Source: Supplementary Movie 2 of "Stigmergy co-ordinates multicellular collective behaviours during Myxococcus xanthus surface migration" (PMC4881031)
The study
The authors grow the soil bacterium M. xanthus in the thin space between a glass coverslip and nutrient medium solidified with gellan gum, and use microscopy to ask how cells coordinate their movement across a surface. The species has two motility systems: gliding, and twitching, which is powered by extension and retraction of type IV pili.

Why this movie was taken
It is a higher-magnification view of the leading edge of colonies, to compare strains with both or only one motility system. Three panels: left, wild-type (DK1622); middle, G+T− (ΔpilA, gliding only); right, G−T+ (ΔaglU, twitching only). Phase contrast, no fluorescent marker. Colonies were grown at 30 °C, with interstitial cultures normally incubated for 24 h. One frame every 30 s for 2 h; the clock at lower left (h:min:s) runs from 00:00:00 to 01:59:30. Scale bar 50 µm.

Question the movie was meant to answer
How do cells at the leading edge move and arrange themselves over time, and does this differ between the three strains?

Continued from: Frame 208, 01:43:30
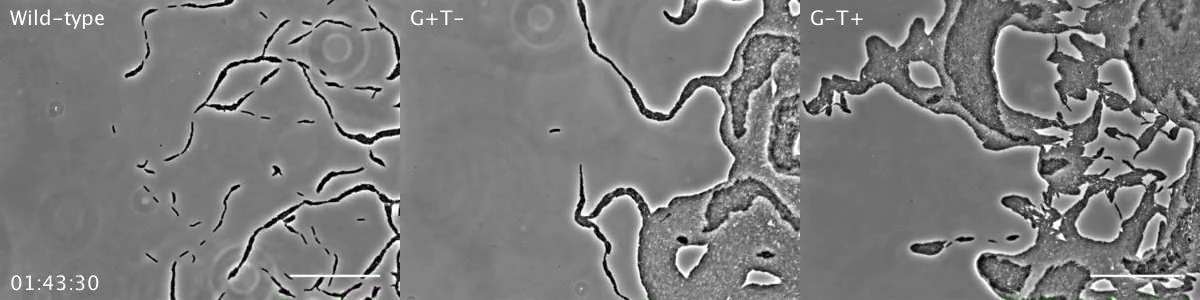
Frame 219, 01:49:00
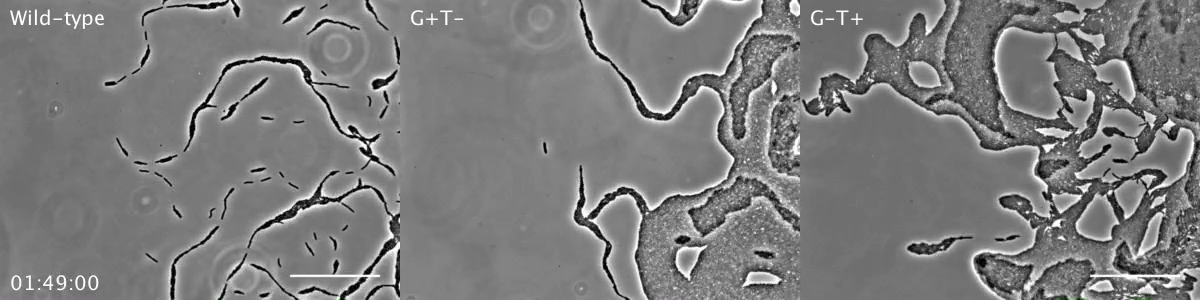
Wild-type cells pile up where groups merge, then spread the crowd along the strand. A small clump enters the edge strand by 01:44:30, and the free limb docks beside it by 01:45:30. The junction swells into a thick knot that lengthens and thins by 01:49:00, probably as cells realign. Nearby the strand breaks briefly around 01:46:00 and reseals. The star-shaped cluster unravels into a line and then separate cells, confirming a brief jam. The thick arm leaves the long strand by 01:49:00, reopening the loop, while cells gather into a clump that links another strand to a nearby group. The outermost strand's tip advances outward at roughly 2 µm/min.

The gliding-only lead group turns through nearly a right angle and now heads across the front at about 2 µm/min, still on unused ground. The projection and streams hold their places.

Twitching-only cells close the gap in the lower bay: the pointed cluster reaches the idle rod-like group by about 01:44:00, takes it in and spans the bay by 01:45:30, then thickens into a lasting bridge. Pili may act once partners are within a few micrometres. The island rejoins its nearest fragment by about 01:45:30, and it and the lower raft creep outward by 1–2 µm.

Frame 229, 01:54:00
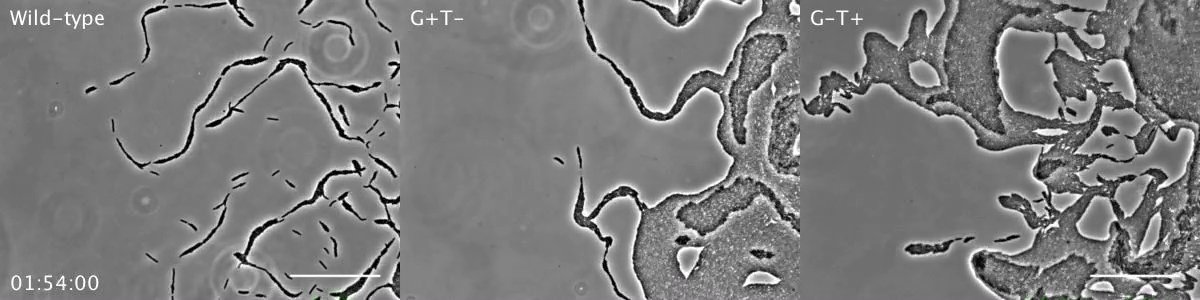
Wild-type cells pull one long strand apart at its bend while building on both sides of the break. The free group inside the bend lines up and reaches the severed apex, and the strand's outer end feeds into the scouts ahead, making one hooked chain roughly 25–30 µm farther out. The outermost strand's lead group separates and keeps advancing at about 2 µm/min. Cells probably glide on after each contact fails.

The gliding-only lead group keeps turning and now heads back toward the colony, approaching the projection it left. Flexible cells can thus steer home in an arc without an obvious reversal. Meanwhile the projection's tip pushes out about 10 µm, thinning or gapping behind its leaders.

Twitching-only cells bridge another bay, above the first: a clump shed earlier from a strand there is drawn out and by 01:52:30 joins a thin strand running from the central raft to the pointed raft opposite. Bridges thus form between close neighbours, probably through pili. The bridge across the lower bay persists. The island's tail fragments again, while the island and lower raft advance about 1 µm.

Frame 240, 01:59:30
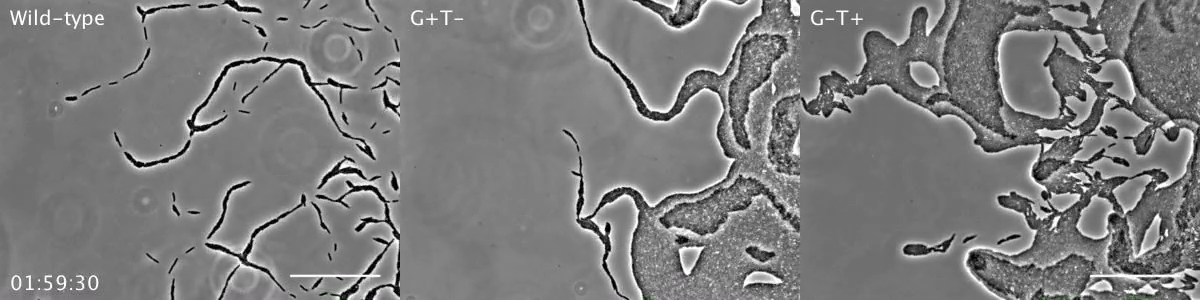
Wild-type cells reseal the severed bend by about 01:56:00, while the free group inside it thins into scattered pieces, so that break did not last. Lower down, the edge strand parts from its knotted limb by 01:55:30 and pushes a blunt arm outward, making a four-armed crossing; an outer strand swings inward and almost touches that arm by 01:59:30. The farthest group advances at about 2 µm/min with followers strung behind it.

The gliding-only lead group completes its return, docking on the projection's flank only by about 01:59:30. The projection's tip extends and bends along the very curve those leaders took about 20 min earlier, the clearest sign here that cells follow an earlier track. Cells without pili can therefore leave a route and rejoin it.

Twitching-only cells snap the upper bay's new strand by 01:55:00; its freed end shortens, thickens and divides into clumps, consistent with pilus retraction among neighbours. A lone rod hardly moves, while the lower raft advances nearly 3 µm.

Over two hours, wild-type cells build changing networks along reused routes, gliding-only cells maintain durable streams, and twitching-only cells remodel contacts while rafts creep outward. Wild-type fluidity probably needs both systems.

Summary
Wild-type *M. xanthus* cells repeatedly join, split and regroup at the colony edge, but the routes outlast the groups. A ring formed by 00:22:00 and opened by 00:31:00, a knot appeared by 00:58:00 and dissolved by 01:08:30, and a severed bend resealed by 01:56:00. At the times sampled, 40–62% of newly occupied spots had carried cells more than 5 min earlier, against 7–22% of nearby open ground. Scouts moved at about 2–3 µm/min, one visibly reversing at 00:57:30, and by 01:59:30 strands reached some 80–90 µm farther out than at the start.

Gliding-only cells kept long streams while the sheet behind them widened, its lobe and side loop fusing by 01:06:30. From 01:15:00 a new projection grew from a sharp bend. Its leaders left, turned back and docked on its flank by 01:59:30.

Twitching-only cells broke and remade contacts in ragged, perforated rafts. Their outer edges crept steadily: about 34 µm in two hours for the lower raft and 44 µm for a snapped-off island, roughly 0.3–0.4 µm/min.

From other work, gliding drives single cells and pili pull on neighbours or on deposited polysaccharide (PMC4880591). Combining both probably gives the wild type its flexibility.

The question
The movie clearly shows that arrangement differs in these fields. Wild-type cells form branching networks of short-lived groups with scouts ahead (00:46:30, 01:13:00, 01:59:30). Gliding-only cells form durable streams that thin to single file and sometimes shed leaders (00:00:00, 01:13:00, 01:39:30). Twitching-only cells stay mostly in rafts and clumps, with few loners and slow outward spread (00:00:00, 01:59:30).

It answers how cells move only partly. Group paths can be followed, but individual cells inside strands and rafts, and most reversals, cannot. Faint phase-dark trails show where gliding-only (about 00:04:00–00:09:00) and twitching-only cells have been, but not clearly on the wild-type scouts' routes here; pili are unseen, so mechanism remains inference. With one field per strain and different starting shapes, the comparison needs replicates.

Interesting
1. After gliding-only leaders curved onto unused ground (01:39:30), the projection's tip retraced their curve by 01:59:30. Slime laid by leaders may steer followers. I am sure of the overlap, less sure of the cause. The leaders' own return could be chance. Test: label slime with fluorescent lectin, track single labelled cells, and score how often groups turn onto trails.

2. Small twitching-only groups are not always stuck. One crossed from raft to island at about 3 µm/min (00:17:30–00:19:30), and the island itself kept advancing, while another rod waited until a cluster reached it (01:44:00). Shed polysaccharide, known to let isolated pilus-driven cells move (PMC3016331), may decide which groups travel. Moderately sure of the movement, unsure of the cause. Test: label polysaccharide and pili, and use cells lacking it.

3. Sharply bounded dark zones spread in the gliding-only sheet from about 00:24:00 and in the central twitching-only raft from 00:34:30. They could be second cell layers, so neither system alone may be required for layering. Layer formation in this species has been tied to local cell order and mechanical stress (PMC11754464). Fairly unsure, because phase contrast does not measure thickness. Test: confocal stacks of fluorescent cells, with cell counts to separate crowding from growth.

